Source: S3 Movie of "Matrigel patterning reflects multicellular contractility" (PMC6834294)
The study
The authors seed several cell types (endothelial cells, fibroblasts, epithelial carcinoma cells) on a soft layer of Matrigel, an extracellular matrix gel, film them by time-lapse microscopy, and compare the recordings with a computational model of cell and matrix mechanics. They also test inhibitors of non-muscle myosin II activity and overexpression of the myosin-binding protein S100A4.

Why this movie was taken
It is part of the basic description of the assay, showing A431 human epithelial carcinoma cells; no inhibitor or overexpression is mentioned for this movie. Cells were seeded at 1600 cells/mm2, covering about two thirds of the surface. Single panel, phase contrast, 10x objective, no fluorescent marker; grey levels show cell outlines and texture, and the dark areas at the start are cell-free Matrigel. Images were collected every 10 min; the printed clock runs from 0 h to 21 h (caption: 22 h). The clock may count from the start of recording, slightly after seeding. Scale bar 500 µm.

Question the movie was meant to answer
How do the arrangement of the cells, the cell-free areas and the gel beneath them behave over about a day, and on what time scale?

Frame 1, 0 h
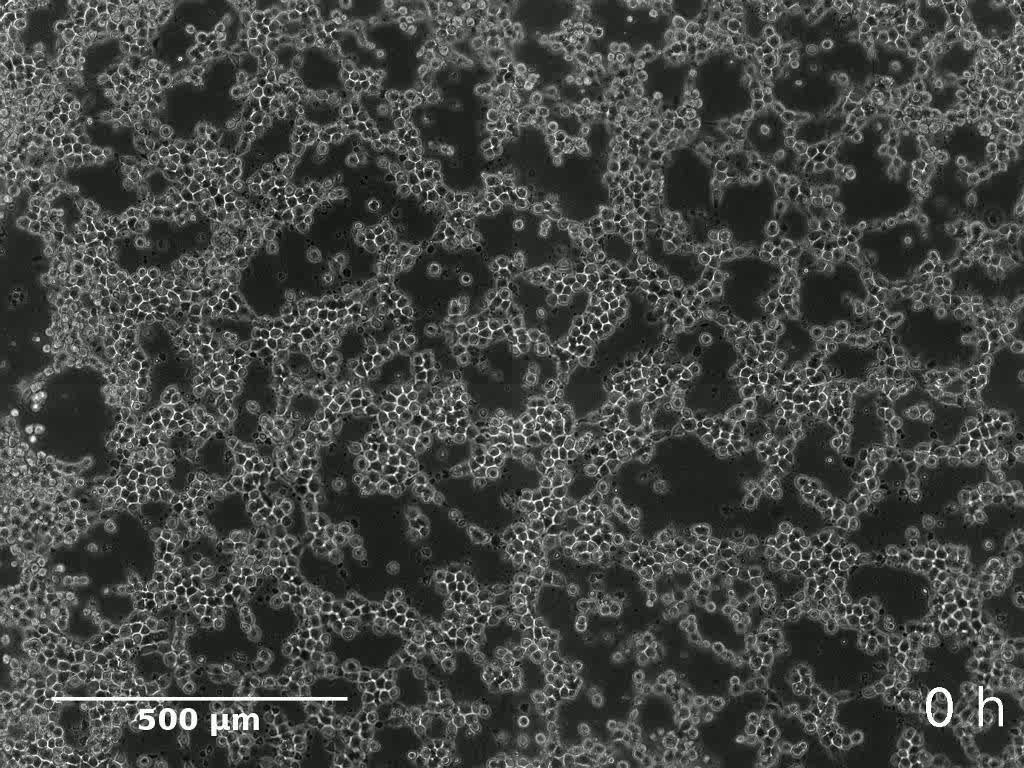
A431 carcinoma cells sit on a soft Matrigel layer, a laminin- and collagen IV-rich gel that they can grip through integrins and pull on with actin and non-muscle myosin II. In epithelial cells generally, E-cadherin junctions link neighbours so that contractile force passes from cell to cell, while adhesions pass it into the matrix. A soft gel yields, so traction can drag the matrix along with the cells; beads embedded in Matrigel moved toward kidney epithelial cell masses unless Rho-kinase was inhibited (PMC4571640). The assay asks whether this mechanical coupling, rather than crawling alone, reorganises the layer, and how fast. Migration, spreading, proliferation and chemical attraction could also reshape it.

At 0 h the cells have already settled into a perforated, branching layer: patches and strands one to several cells wide enclose many bare areas. The largest of these equal circles roughly 200–250 µm across, though most are under 150 µm. Most cells are still compact and only about 15–20 µm wide, and a few lie alone in the gaps, so spreading is probably at an early stage. Within patches they pack into polygons with bright shared borders, showing close contact, though phase contrast cannot tell whether the junctions are mature. The irregular holes probably reflect chance seeding at two-thirds coverage plus early clustering. A single frame cannot show tension or gel displacement; coordinated movement of strands and gap edges would be the first evidence.

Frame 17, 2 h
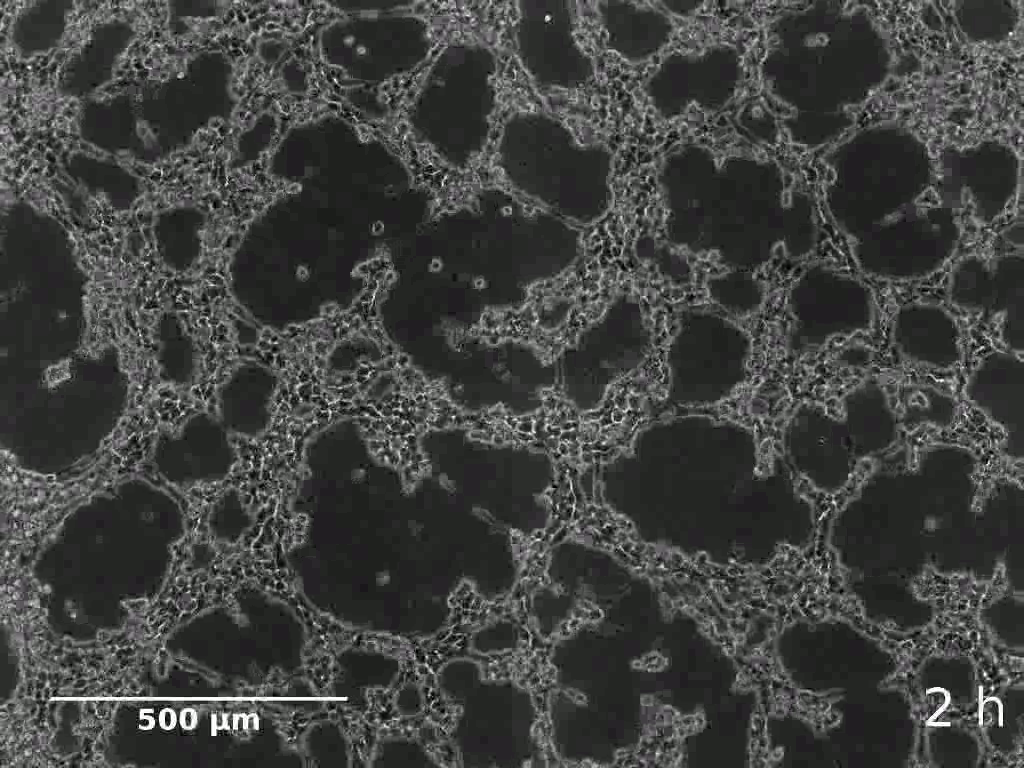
The cell layer is pulling itself together into a coarser network, consistent with myosin-driven tension carried through cell contacts and the gel. Cells pack more tightly and their polygonal outlines become harder to resolve, perhaps because the strands are thickening out of focus. Many ragged bare areas widen into rounded gaps with smooth, arched borders, as expected of edges under tension, while some smaller gaps narrow; bare surface grows from about a third to half of the view. Two hours is too short for proliferation to explain this.

Some gaps enlarge by merging. At the edge of the view, a strand between two gaps thins, breaks and shortens into a compact island. Another bridge near the centre parts, leaving a stump and a lobed opening roughly 600 µm across.

The gel surface appears to move too. Fine specks lying on the bare surface drift mostly outward toward the gap borders, typically by about 10 µm within the first hour, and in one wide gap by 15 µm or more in diverging directions. In the central opening an off-centre round cell likewise shifts about 25 µm toward its nearest edge, while one nearer the middle barely moves. Specks cannot crawl, so matrix being drawn under the strands is the simplest explanation, although loose debris stirred by fluid is not excluded.

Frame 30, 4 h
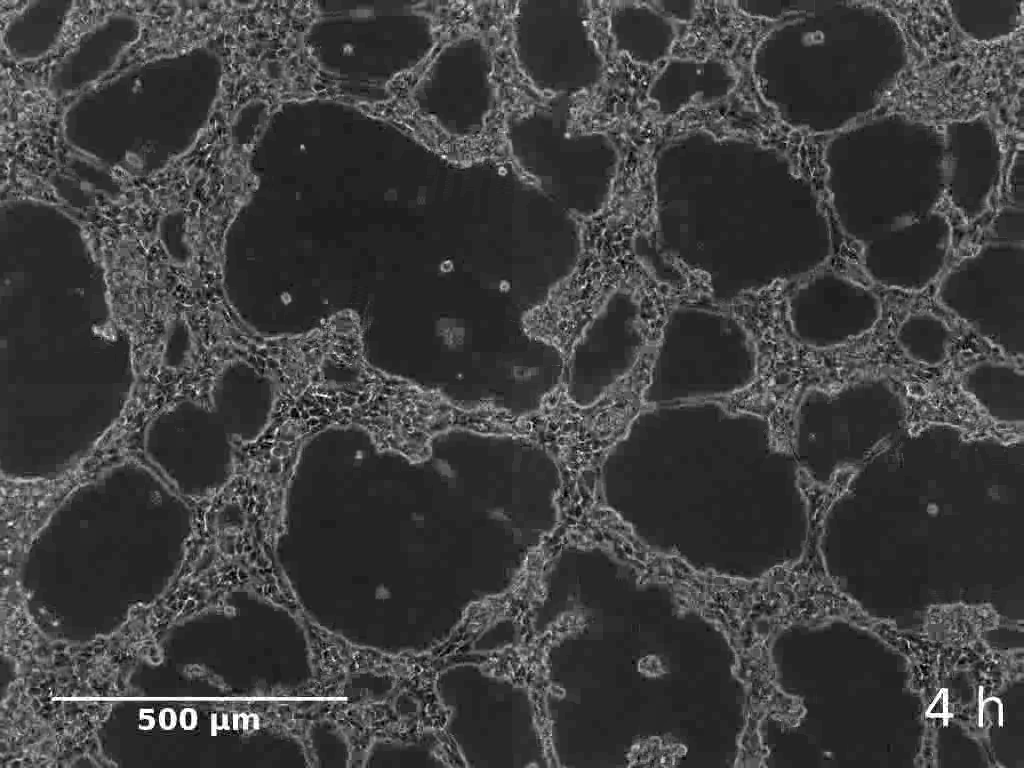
The network keeps contracting, and the gel surface appears to be moving with it. Around the large central gap, isolated cells that stay round, with no visible protrusions, travel apart, each toward its nearest edge: about 50 µm down and outward, 40 µm sideways and 70 µm upward, while one nearer the middle shifts under 20 µm. This diverging pattern suits passengers on matrix being hauled under the strands, in line with the earlier outward drift of surface specks. Attraction toward the network is not excluded, but their round shape makes active crawling less likely.

The broken bridge's stump pulls back steadily by about 120 µm and rounds into a blunt bulge, drawing a nearby single cell with it. The opposing peninsula shortens by about 80 µm into a knob. Actomyosin tension, no longer balanced across the break, probably drives both retractions. As the peninsula withdraws, it leaves behind a blurred clump of cells that does not follow, perhaps because they are held deeper in the gel. Gap borders become smoother and more arched, and several small gaps within thick strands narrow, as cells gather into fewer, denser cords.

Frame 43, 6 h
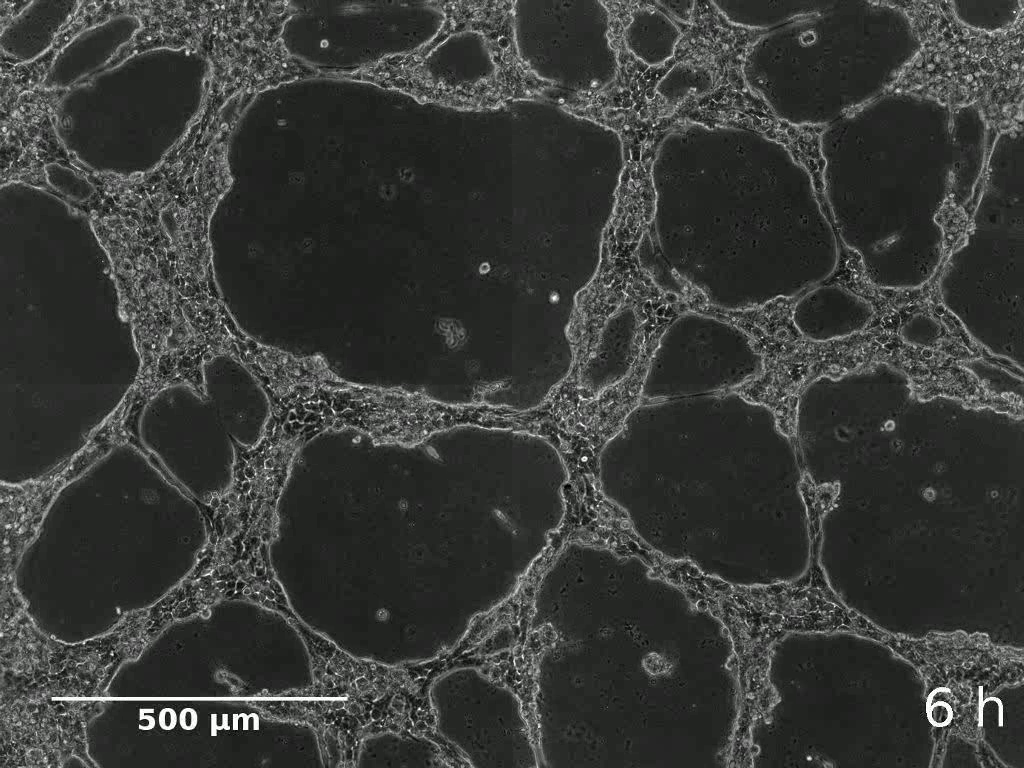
Tension continues to smooth the network and enlarge its main gaps, with matrix transport still the best explanation for the isolated cells' movement. The central gap now opens fully into its upper neighbour and widens from about 600 to 700 µm. The broken bridge's stump sinks into its strand, leaving a slight bump, while the opposing knob retreats about 65 µm.

On that knob's side, two single cells travel about 65 and 85 µm the same way, while the gap between them grows from roughly 105 to 125 µm, as if the gel between them were stretching. Another single cell reaches the lower border and becomes indistinguishable from it. Crawling is not excluded, but the two still-visible cells remain compact, without obvious protrusions.

Elsewhere, failed bridges recoil into knots and their gaps combine, whereas small gaps inside thick strands shrink or close. Wide gaps thus grow as narrow ones vanish, probably because cells and underlying matrix are gathering into the thicker cords.

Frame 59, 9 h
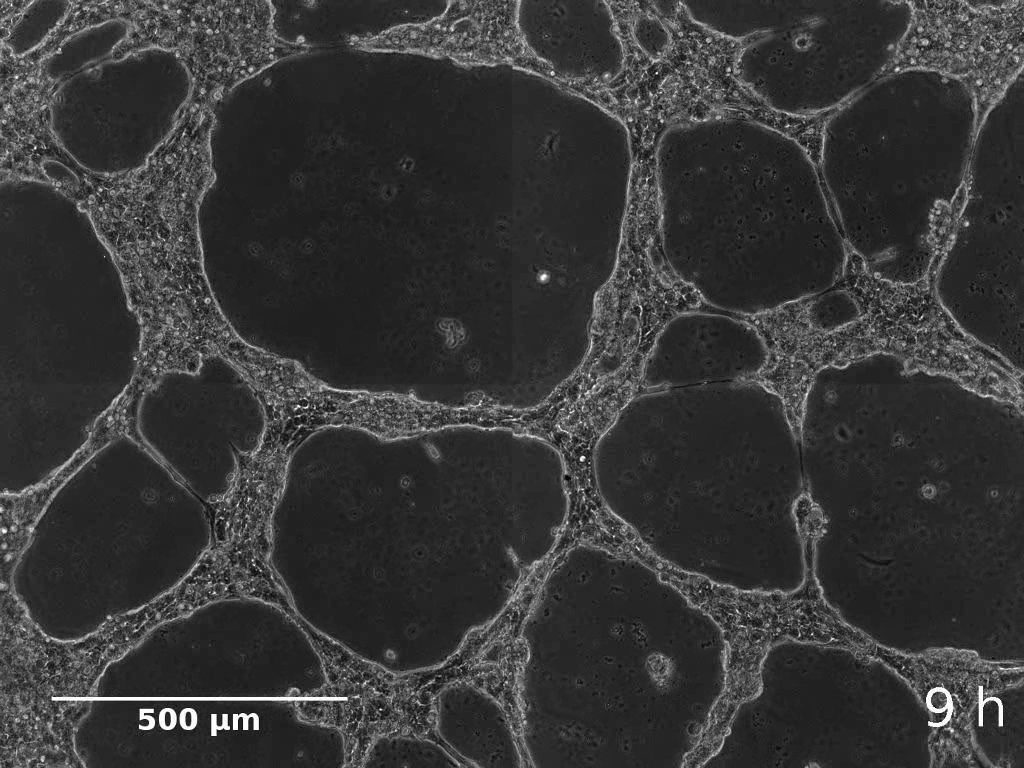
The network is still coarsening, but more gradually: the central gap widens only from about 700 to 730 µm in under three hours, while its upper border rises as the strand above it thins.

Transport by the gel surface is now better supported than crawling. One round single cell glides steadily about 100 µm toward the nearby strand, and faint cell-free specks between it and the strand slide the same way, the clearest by about 80 µm. Over the same period the strand edge retreats only about 30 µm, so the specks close in on it, as if the gel surface were being reeled in beneath the strand. Another single cell reaches that strand and disappears into it, and a small round body moves about 70 µm toward the opposite upper border. Beads in Matrigel move toward other epithelial cell masses in the same way (PMC4571640). Yet a clump about 120 µm from the gliding cell and many fine marks around it stay fixed; they probably lie deeper, where the matrix is held in place.

Small gaps enclosed by thick tissue shrink or close, and one of two paired thin bridges is lost, its cells gathering against the survivor. Tension thus seems to favour fewer, smoother cords.

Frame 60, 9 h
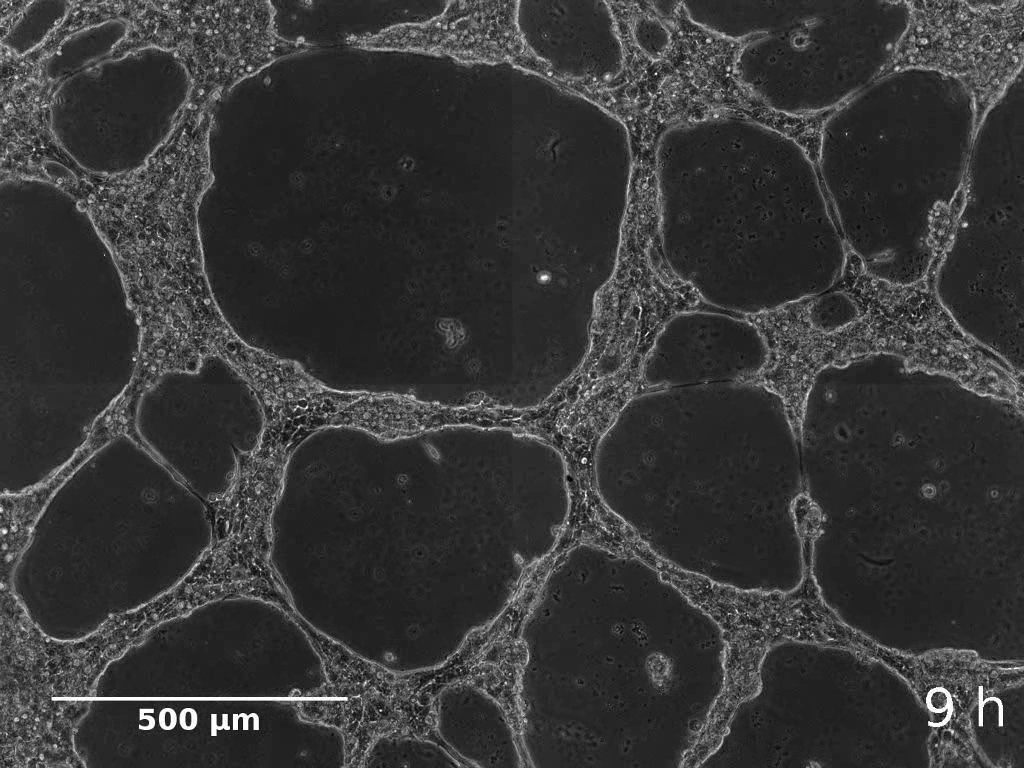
The network barely changes within this clock hour. Its rearrangement therefore now takes hours, unlike the fast recoils after the early bridge failures. The main gaps keep their outlines, with the central one still about 720–730 µm wide. The round single cell and the nearby clump inside it stay essentially in place, so this interval cannot separate matrix transport from crawling.

The thin bridges also hold. The cord beside the knot of cells on the right and the fine bridge above the neighbouring gap stay straight and unbroken, which suggests they are taut, with pull and resistance nearly balanced over minutes. Small gaps within thick tissue, such as the one at the junction above these bridges, perhaps narrow by a few micrometres, in line with their earlier closure, but the change is close to the limit of what can be judged. Near-balance need not mean that contraction has stopped: slow, viscous yielding of the gel could continue below this resolution.

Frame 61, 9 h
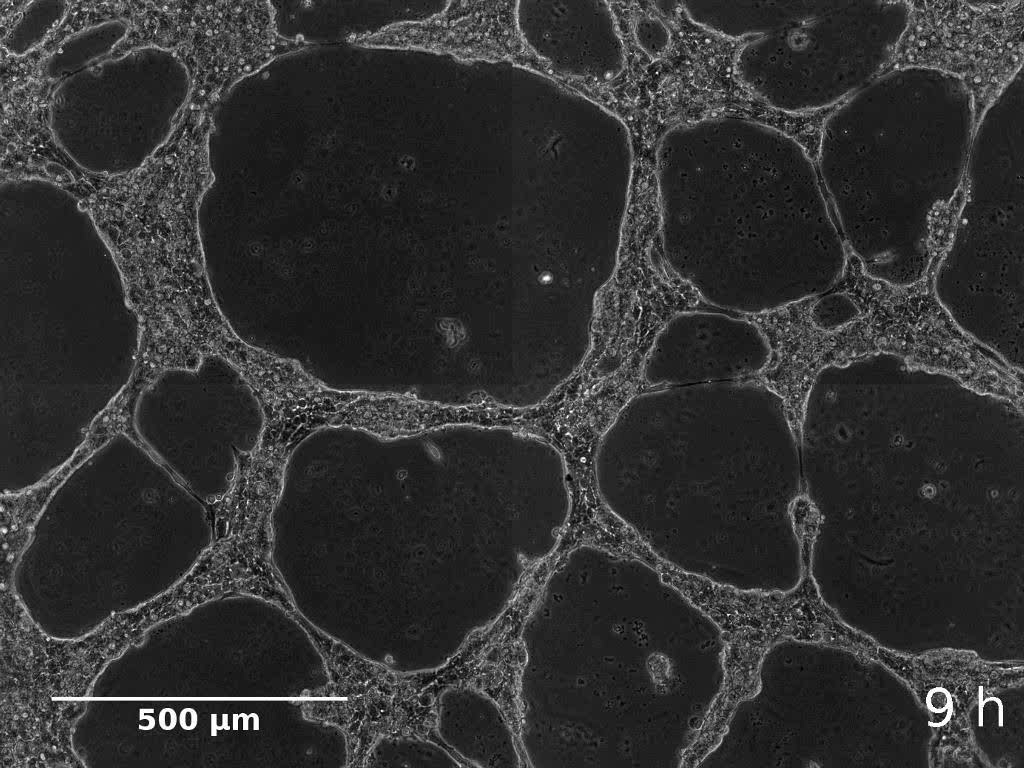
The network stays close to mechanical balance, again with only slow adjustment within the same clock hour. The large gaps keep their outlines, and the thin bridges remain straight and intact, including the one between the paired gaps on the left. Where that bridge joins its strand, the tissue still looks drawn into cords around narrow slits, as if the load were focused there, though shape alone cannot prove tension. A pointed spur on the neighbouring gap edge also persists without recoiling.

The small enclosed gap at the right-hand junction flattens by perhaps 5 µm, continuing the slow closure seen earlier. In the central gap, the round cell shifts only a few micrometres toward its nearby strand while the clump stays put; this agrees in direction with its earlier glide but is too small to separate matrix transport from crawling. Cell contraction is probably still working against a slowly yielding gel, with abrupt change returning only when a bridge fails.

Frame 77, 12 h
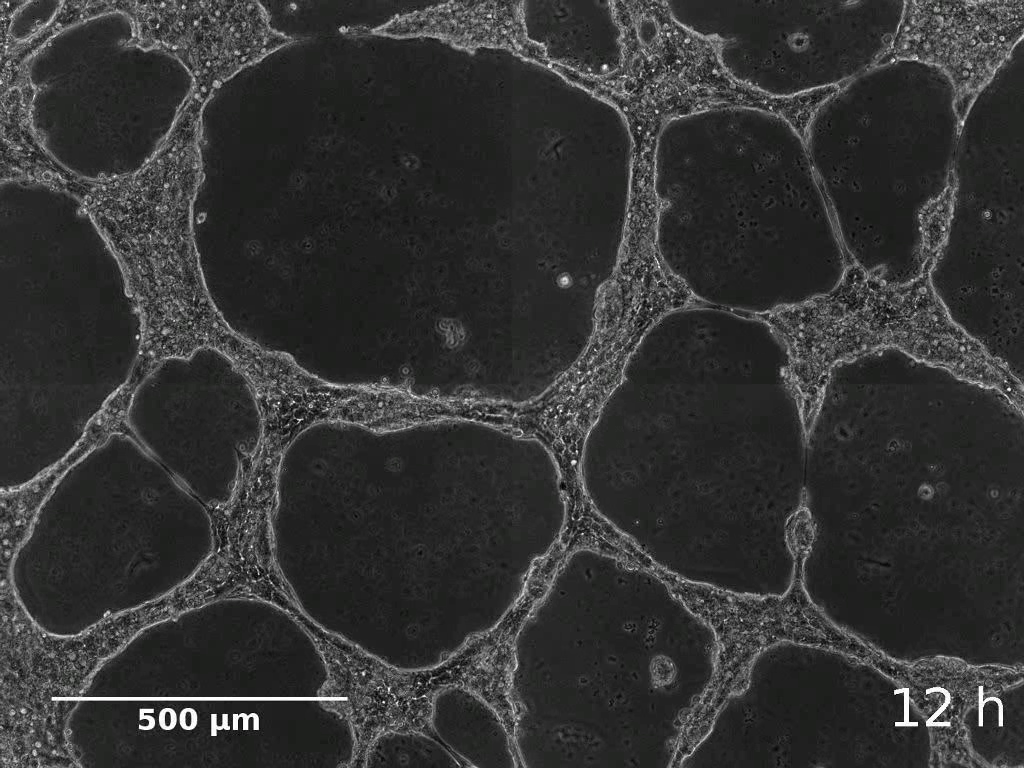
Slow loading with sudden failure now drives the coarsening. The fine bridge above the right-of-centre gap holds until almost 12 h, then parts within about 10 min. Its ends recoil to small bumps on the strands, and the two gaps join into one about 480 µm tall. This supports the earlier reading that it was taut, with myosin tension probably outlasting weakening cell contacts or matrix. At the upper left, another bridge parts, leaving a short spur.

Thick tissue instead keeps gathering inward: the small gap at the right-hand junction closes by about 11 h, and an elongated body below the central strand is drawn into its edge, followed by a round cell that travels about 50 µm.

Two cords lose cells from their middles without breaking. The knot on the right-hand cord slides about 30 µm toward the lower junction while the fine thread above it lengthens, and above the central gap the cells draw apart along a thin thread. Both threads may be stretched matrix, or thin cell processes.

The central gap hardly widens (about 740 µm). Its round cell drifts about 30 µm toward the strand, slower than before, and faint specks ahead of it drift too, crowding toward the strand edge, while the clump stays fixed. A moving surface layer of gel fits this better than crawling.

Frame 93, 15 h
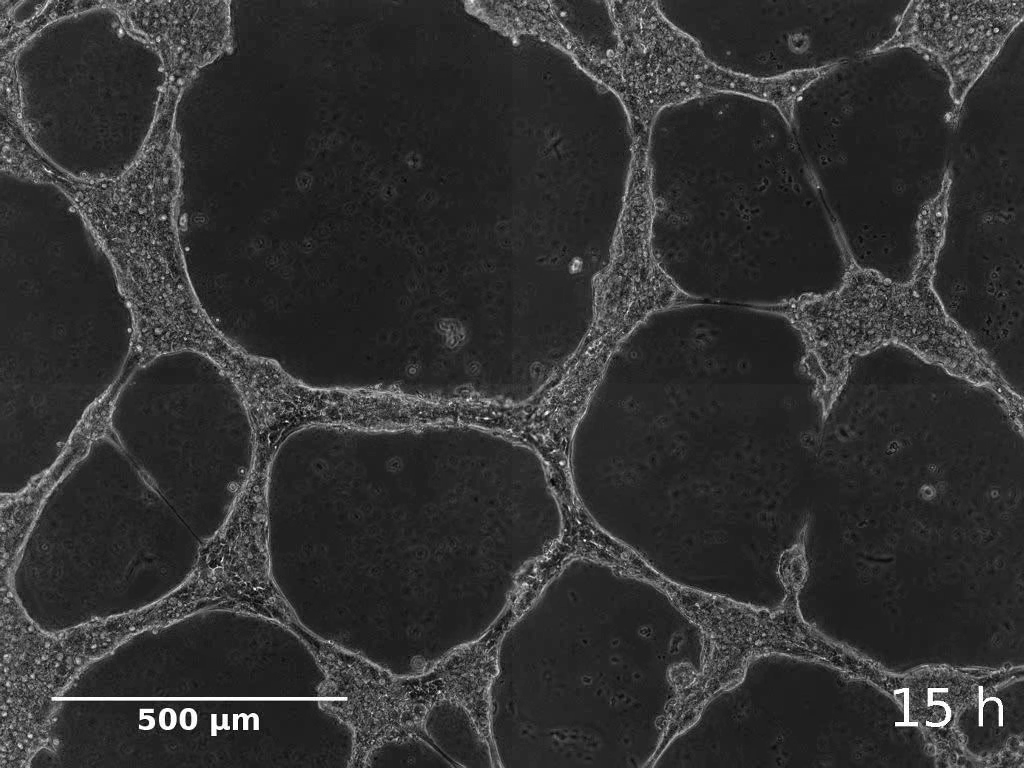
The slow-load, sudden-failure cycle continues, now in the largest strands. Over the central gap the thinned strand's cell-bearing ends draw apart to about 110 µm, joined by at most a barely visible thread, yet stay pointed and nearly in line for over an hour. At about 15 h this link fails and both ends recoil roughly 100 µm or more within 10 min. Tension was thus probably carried across a nearly cell-free span, most likely by matrix, and stored in cells and gel. The gap opens beyond the view while widening slightly to about 770 µm.

The right-hand cord follows the same path. Its knot slides another 60 µm toward the lower junction as the thread stretches and fades from view, leaving two facing points about 150 µm apart. The points stay drawn out rather than rounding up, so a link too thin to see may still load them. Creep of an attenuated matrix strand would explain this. The left bridge also thins but holds.

The round cell in the central gap becomes a doublet by about 13 h, probably by division, so its rounding at 12 h may have been mitotic. The pair drifts about 30 µm strandward, the clump staying fixed. A small aggregate farther down moves 30 µm to meet an advancing strand, consistent with matrix being drawn beneath it, though crawling remains possible.

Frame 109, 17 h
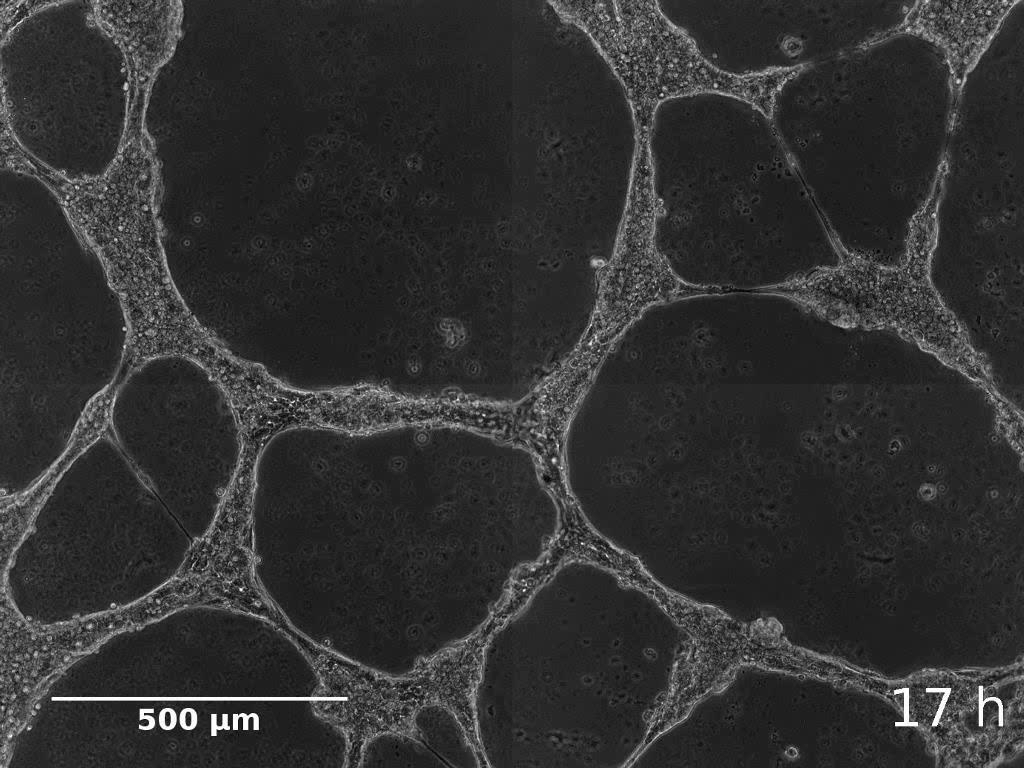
The right-hand cord finally loses its counter-pull, and both remnants are absorbed by the network. Although no link between its two points can be seen, they stay drawn out until late in the 15 h clock hour; then, within about 10 min, the upper spur withdraws roughly 80–90 µm and the lower tip about 65 µm in the opposite direction. Simultaneous recoil suggests that an almost invisible matrix thread had still been carrying load across the bare span. The upper remnant then flattens into its strand over the next hour, while the rounded lower knot sinks against its strand more slowly. The fine bridge above also shifts about 20 µm away from the merged gap, consistent with lost tension.

Force also rebalances around the central gap: its broken upper ends keep separating, while the left strand moves outward, widening the gap to about 825 µm, faster than before its upper strand failed, and narrowing its left neighbour. The cell doublet reaches the right border after roughly 40 µm, while the clump stays fixed, leaving surface-gel transport plausible but crawling not excluded. At upper right, another bridge thins to a faint thread, but the left bridge holds.

